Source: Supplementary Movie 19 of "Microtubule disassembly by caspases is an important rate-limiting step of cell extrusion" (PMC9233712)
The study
The authors film the pupal notum of Drosophila, a single-layer epithelium on the back of the thorax, to study how caspases, actomyosin and microtubules relate to cell extrusion (expulsion of a cell from the layer).

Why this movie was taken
It belongs to a test combining a block of caspase activation with microtubule loss. Clones express RNAi against hid, a proapoptotic gene needed for caspase activation; pupae (about 16 h after pupal formation) are injected with colcemid, which depolymerises microtubules. The printed caption gives only the movie number, so treatment is taken from the text. Two rows show separate examples. Columns: merge, E-cad-tdTomato (cell junctions; magenta in merge), UAS-his-IFP (histone, nuclei of clone cells), UAS-GC3Ai-GFP (fluoresces when effector caspases are active; probably green in merge). Clock runs 00:00 to 01:45 h:min, 22 frames, about 5 min apart. The bottom row is blank in the last frame. Scale bar 10 µm.

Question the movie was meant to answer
What happens to hid-RNAi cells after colcemid, and what is their effector caspase activity?

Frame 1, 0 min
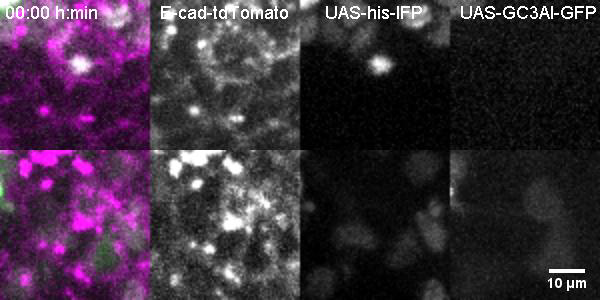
The pupal notum is a single sheet of epithelial cells joined by E-cadherin at adherens junctions, which couple each cell's actomyosin to its neighbours. Unneeded cells leave by shrinking their apical surface and dropping out while neighbours seal the gap. From other work, Hid normally blocks the inhibitor Diap1, freeing Dronc to activate effector caspases, and hid RNAi leaves almost no GC3Ai signal in the notum (PMC13687027). Apical microtubules probably help the cell resist shrinkage. This experiment depletes Hid in clones and removes microtubules with colcemid, asking whether cells can still leave when the caspase route is blocked.

At the start, the cells are still in the tissue. In the upper example, E-cadherin faintly outlines a cell about 15 µm across, larger than its neighbours, with a strongly histone-labelled mass only 5 µm wide lying off-centre inside it. Chromatin this compact in a large rounded cell could be mitotic or dying. GC3Ai there is no higher than in neighbouring clone cells, so effector caspases are not detectably active. In the lower example, dimmer clone nuclei accompany weak GC3Ai in two cells: the fainter overlaps a nucleus, while the rounder, slightly brighter one shows none in this plane. A stronger source sits at the margin. E-cadherin is patchy and punctate, perhaps in vesicles, fragmented junctions or a plane below the junctions.

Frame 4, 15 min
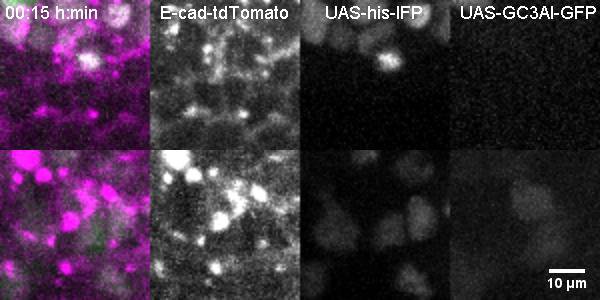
The upper hid-RNAi cell appears to be starting to contract its apical surface without detectable effector caspase activity. Its E-cadherin outline is a clear ring enclosing about 190 µm² at 5 min and about 155 µm² at 15 min, and it moves together with the compact nucleus inside it, which supports their belonging to one cell. GC3Ai stays at background. Neighbouring outlines show no such trend and their junctions remain visible, so a change of focus is a weaker explanation, though the loss is still modest and the ring was less complete at 0 min. Actomyosin pulling on junctions no longer braced by microtubules is a plausible driver, but neither is labelled. The histone-bright nucleus stays compact and unfragmented.

In the lower example, the clone nuclei stay intact, but the rounder GC3Ai-positive body brightens by about a third by 15 min. That is close to the noise, so a beginning of caspase activity is only possible. A thin GC3Ai-positive strand reaching it at 5–10 min is gone by 15 min; it may be a cell process or passing debris.

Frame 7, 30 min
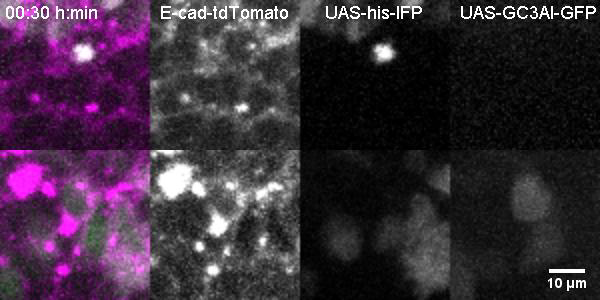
The upper hid-RNAi cell keeps shrinking its outline without detectable effector caspase activity. The E-cadherin ring is ragged but can still be followed around the nucleus, and the area it encloses falls from about 155 µm² at 15 min to 120–140 µm² at 25–30 min, while surrounding junctions persist. Apical contraction is therefore the likeliest reading, and GC3Ai stays at background. The histone mass dims briefly at 25 min and is bright again at 30 min at nearly the same size, about 5 µm, so the chromatin was already fully compact and is not condensing further. A mitotic cell held up by colcemid or a pyknotic nucleus would both do this.

In the lower example, one cell's GC3Ai has roughly doubled since the start without its body shrinking, while the fainter signal beside it does not climb in step. This favours slow effector caspase activation over a shift in focus. No nucleus lies within the body in this plane; nearby nuclei stay unfragmented. A mottled histone-positive body more than 12 µm across enters beside them from 25 min. It is too large for a haemocyte nucleus, and a polyploid fat body nucleus drifting beneath the epithelium is more likely; these giant cells swim through the thorax at this age (PMC12148041). The GC3Ai-positive strand reappears at 20–25 min and goes again, which favours a moving cell process over passing debris.

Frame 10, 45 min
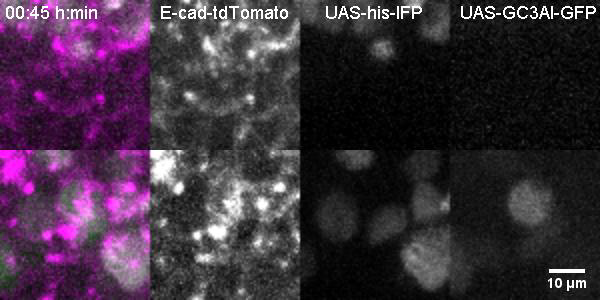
The upper hid-RNAi cell continues to close its outline without detectable effector caspase activity. E-cadherin still surrounds the compact nucleus at 40–45 min, now with bright puncta on its rim, and the enclosed area is down to about 105 µm² from roughly 190 µm² at 5 min. The junction of neighbouring cells, a curve between two bright puncta, persists over the same time, so the decrease is unlikely to be focus alone. The nucleus is bright until 40 min, then dims and blurs at 45 min without becoming smaller or fragmenting. Other clone nuclei come into view at that moment, so a change in the imaged plane explains the dimming better than chromatin loss.

In the lower example, one cell's GC3Ai keeps climbing and is more than double its starting level, in a body of unchanged area, so rounding cannot account for the gain. Low effector caspase activity is the likelier cause, despite Hid depletion. E-cadherin overlies this body, as it has since the start, so its clustering is not a new closure. A nucleus overlaps the body's edge from 40 min; it had lain beside it with the fainter GC3Ai signal and probably belongs to that neighbouring cell. The large histone-positive body sharpens into a rounded, mottled mass at least 16 µm across, which fits a large polyploid nucleus such as that of a fat body cell.

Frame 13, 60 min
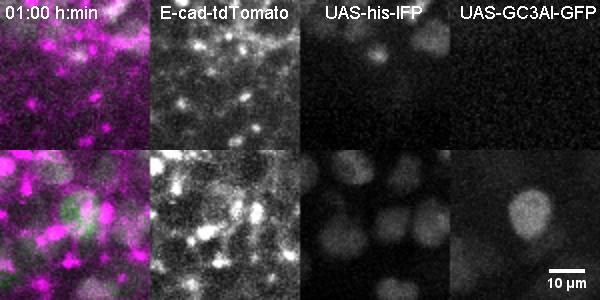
The upper hid-RNAi cell is close to losing its outline, still with background GC3Ai. E-cadherin puncta now flank the compact nucleus closely, and the area they enclose falls from about 100 µm² at 45 min to 80 at 50 min and about 50 at 60 min, close to a quarter of the 5 min value. This is the strongest sign yet of apical closure without detectable effector caspase activity. However, the curved junction nearby is lost by 50 min and other nuclei are in view, so the imaged plane has shifted and part of this last step may come from that. The histone mass stays dim but compact, so its earlier dimming was not progressive loss.

In the lower example, one clone cell shows a steady GC3Ai gain: its body, about 12 µm across, brightens at nearly constant size to more than three times its starting level by 60 min, while the diffuse signal beside it stays weak. Effector caspase activity is probably sustained there, through incomplete Hid depletion or other proapoptotic inputs. The nucleus overlapping one side is probably a neighbour's, since the body carried none before 40 min, so it cannot show whether this cell's own chromatin is intact. E-cadherin forms a ring over it at 50 min, then breaks into a patch and flanking clusters, which is not a clear closure.

The large mottled histone body fades within 5 min and is gone by 55 min while neighbouring nuclei remain, as expected if a mobile fat body cell has moved on.

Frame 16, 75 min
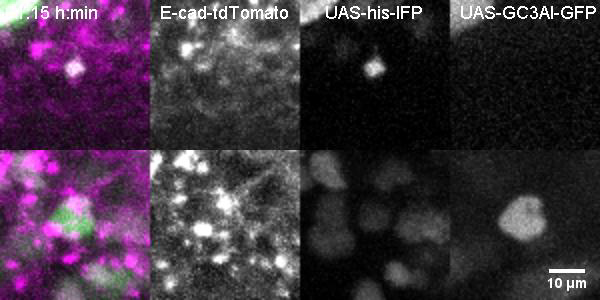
The upper hid-RNAi cell keeps its condensed chromatin after its E-cadherin outline has gone, still without detectable effector caspase activity. From 65 min no closed outline can be followed around the nucleus, and most E-cadherin puncta beside it fade; this follows the shrinkage up to 60 min, so apical closure is likely, although the plane changes again at 65 min and a closing point is not seen. The histone mass becomes bright again at 65 min, slightly lobed and about 5 µm across, roughly half the width of neighbouring nuclei. It was just as compact and bright during the first 40 min, so this is a return into the plane and not new condensation. Chromosomes held in mitosis by colcemid would stay like this, as would a caspase-independent pyknotic nucleus in a departing cell. A body positive for both GC3Ai and histone enters at the far corner by 75 min, possibly another dying cell, a phagocyte with engulfed material or a large mobile fat body cell.

In the lower example, the GC3Ai-positive cell gains a further quarter in signal from 60 to 75 min at nearly constant area while changing from oval to angular. Because GC3Ai accumulates, this continued climb means effector caspases are still active, not levelling off. E-cadherin gathers over one side. The nucleus lying under the body shifts relative to it and is probably not its own.

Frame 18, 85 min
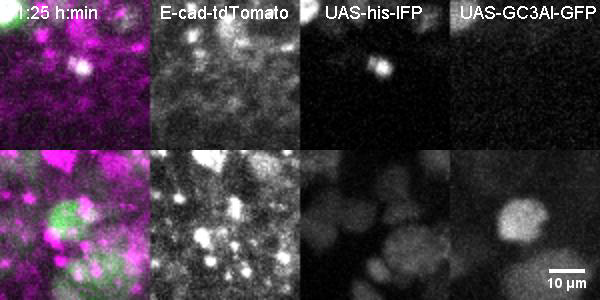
The upper hid-RNAi cell's condensed chromatin changes shape, still without detectable effector caspase activity. Its compact histone mass elongates at 80 min and by 85 min shows a bright lobe with a smaller, dimmer one attached, while GC3Ai stays at background. Nuclear breakdown in a caspase-independent death or departure fits the uneven lobes; a colcemid-arrested chromosome cluster rearranging or turning is also possible. In a round, E-cadherin-outlined cell nearby, the histone label is irregular and clumped at 80–85 min, much like unaligned chromosomes, which suggests that mitotic arrest is present in this tissue. No apical E-cadherin outline can be traced around the compact nucleus, so its extrusion remains unproven. The GC3Ai- and histone-positive body at the corner persists.

In the lower example, the GC3Ai-positive cell rounds at 80 min and becomes slightly angular again while its total signal rises by a little over a tenth in 10 min, so caspase activity continues at a moderate rate. E-cadherin forms short bars on opposite sides of it, then breaks into puncta by 85 min, too transient to be a closing ring. Beside it, a larger, weaker GC3Ai-positive body expands into view around a large intact histone-positive nucleus. Its size and rapid arrival fit a fat body cell moving in beneath the epithelium better than an epithelial cell activating caspases.

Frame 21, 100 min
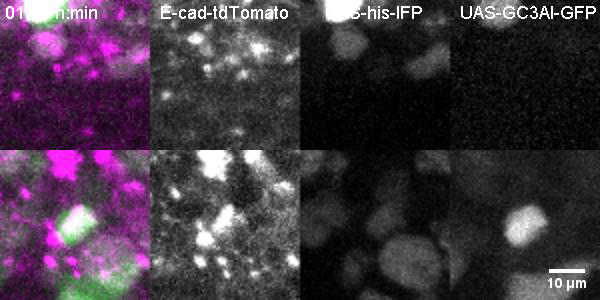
The upper hid-RNAi cell loses its condensed chromatin from the imaged plane without detectable effector caspase activity. The histone mass is slightly smaller at 90 min, about 4 µm, with its dim lobe still attached, and is gone at 95 and 100 min. A condensed nucleus dropping basally in a caspase-independent extrusion would fit, after the earlier shrinkage of the E-cadherin outline. However, the whole view changes between 90 and 95 min: larger nuclei appear and the E-cadherin pattern is replaced, so the plane has moved abruptly. In the earlier plane shift at 45–60 min, with similarly placed large nuclei in view, the compact nucleus was dim but visible, so its complete absence now favours real loss. The body positive for histone and GC3Ai leaves and returns at the edge, consistent with something mobile.

In the lower example, the GC3Ai-positive cell keeps gaining signal to 90 min, when it becomes lobed as blebbing apoptotic cells do. It then shrinks by over a third, to about 70 µm² at 100 min, and brightens per unit area while its total signal falls. The final brightening is therefore concentration of existing reporter in a contracting cell, after a long rise that does report caspase activity. E-cadherin draws into a bar across it and then a thicker cluster, so its junctions are probably contracting as it leaves. Nearby nuclei stay unfragmented.

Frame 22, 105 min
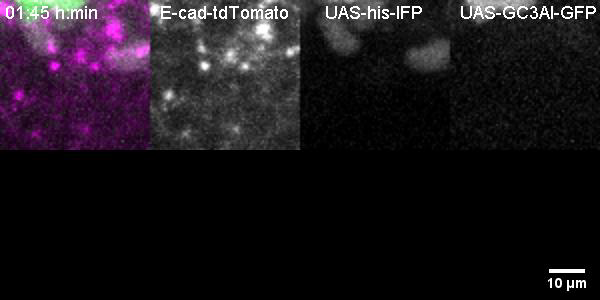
The upper tissue stays without its condensed nucleus and without any caspase signal where that cell had been. The compact histone mass does not return at 105 min and GC3Ai there remains at background. The same large neighbouring nuclei have stayed in view since 95 min, so the plane has not moved back, and the repeated absence counts as one event and not as three. What supports real loss is that the compact nucleus was still visible at 45–60 min with a similar set of nuclei in view. Departure of the hid-RNAi cell by a caspase-independent route, probably basal extrusion, therefore remains the best reading. A deeper plane or sideways movement still fits, because E-cadherin shows only scattered puncta and no closed junction where the cell was.

Two ordinary clone nuclei remain nearby without fragmenting. One changes from round to elongated, perhaps as its cell moves or the plane shifts. The body positive for GC3Ai and histone at the edge shows much less histone than at 100 min, as a mobile cell crossing the plane would.

The lower recording has ended, so the fate of its compacting GC3Ai-positive cell is unknown; the blank is not extrusion.

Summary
The notum is an E-cadherin-joined sheet that loses cells by apical closure and basal exit. From other work, effector caspases usually drive this, hid RNAi leaves almost no GC3Ai signal (PMC13687027), and microtubules probably resist shrinkage; here Hid was depleted and colcemid added.

In the upper example, a compact, histone-bright nucleus lies off-centre inside an E-cadherin ring. The ring shrinks from about 190 µm² at 5 min to about 155 at 15, 105 at 40–45 and 50 at 60 min, then cannot be traced. The nucleus stays about 5 µm wide from the start, dims at 45–60 min when the plane shifts, is clearly lobed at 85 min, and is gone from 95 to 105 min. GC3Ai stays at background there throughout.

In the lower example, one cell raises GC3Ai steadily, about fivefold from 0 to 90 min, at nearly constant size and without a plateau. It becomes lobed at 90 min, then shrinks by over a third by 100 min as E-cadherin gathers over it. The recording ends before its fate is known.

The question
The movie answers this partly. The upper hid-RNAi cell probably leaves the epithelium after colcemid without detectable effector caspase activity: its outline contracts to about a quarter over an hour, the condensed nucleus disappears by 95 min, and GC3Ai stays at background. The contraction to 45 min happens while nearby junctions persist, so focus alone is unlikely; the last steps coincide with plane changes, and no ring is seen closing to a point. The lower cell differs: sustained caspase activity precedes lobing and contraction, with no exit seen. Colcemid-treated hid-RNAi cells can therefore behave in two ways, one without and one with effector caspase activity. Two examples, neither with an uninjected control beside it, cannot show that microtubule loss caused either behaviour or how common each is.

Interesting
The upper nucleus stays compact for about 90 min before vanishing, in a cell that starts larger than its neighbours. It could be a colcemid-arrested mitotic cell, making its loss a response to arrest, or a caspase-independent pyknotic nucleus. A nearby round cell with clumped, chromosome-like histone at 80–90 min makes arrest plausible, but I am unsure. Phospho-histone H3 staining, or comparing colcemid in cells blocked in G2, would separate them.

GC3Ai in the lower cell climbs for 90 min despite Hid depletion. Because neighbouring signal does not climb with it and the body does not shrink, real caspase activity is likely (moderate confidence), through Reaper, Grim, residual Hid or stress from the drug. No nucleus can be assigned to this cell, since those overlapping it shift independently, so its chromatin state is unknown. Expressing p35 or Diap1, or deleting all three genes, with a volume-normalised inert fluorophore, would test it.

Large histone-positive bodies, 12–17 µm across, enter and leave within minutes at 25–55 min, and one with surrounding GC3Ai arrives beside the lower cell from 75–80 min. Such nuclei are too big for haemocytes. They probably belong to polyploid fat body cells, which at 16 h swim beneath the thoracic epidermis at about 3 µm/min (PMC12148041) and can help haemocytes clear debris at wounds (PMC6113741); confidence is moderate. A fat body marker with z-stacks would show this and whether they take up extruded cells.

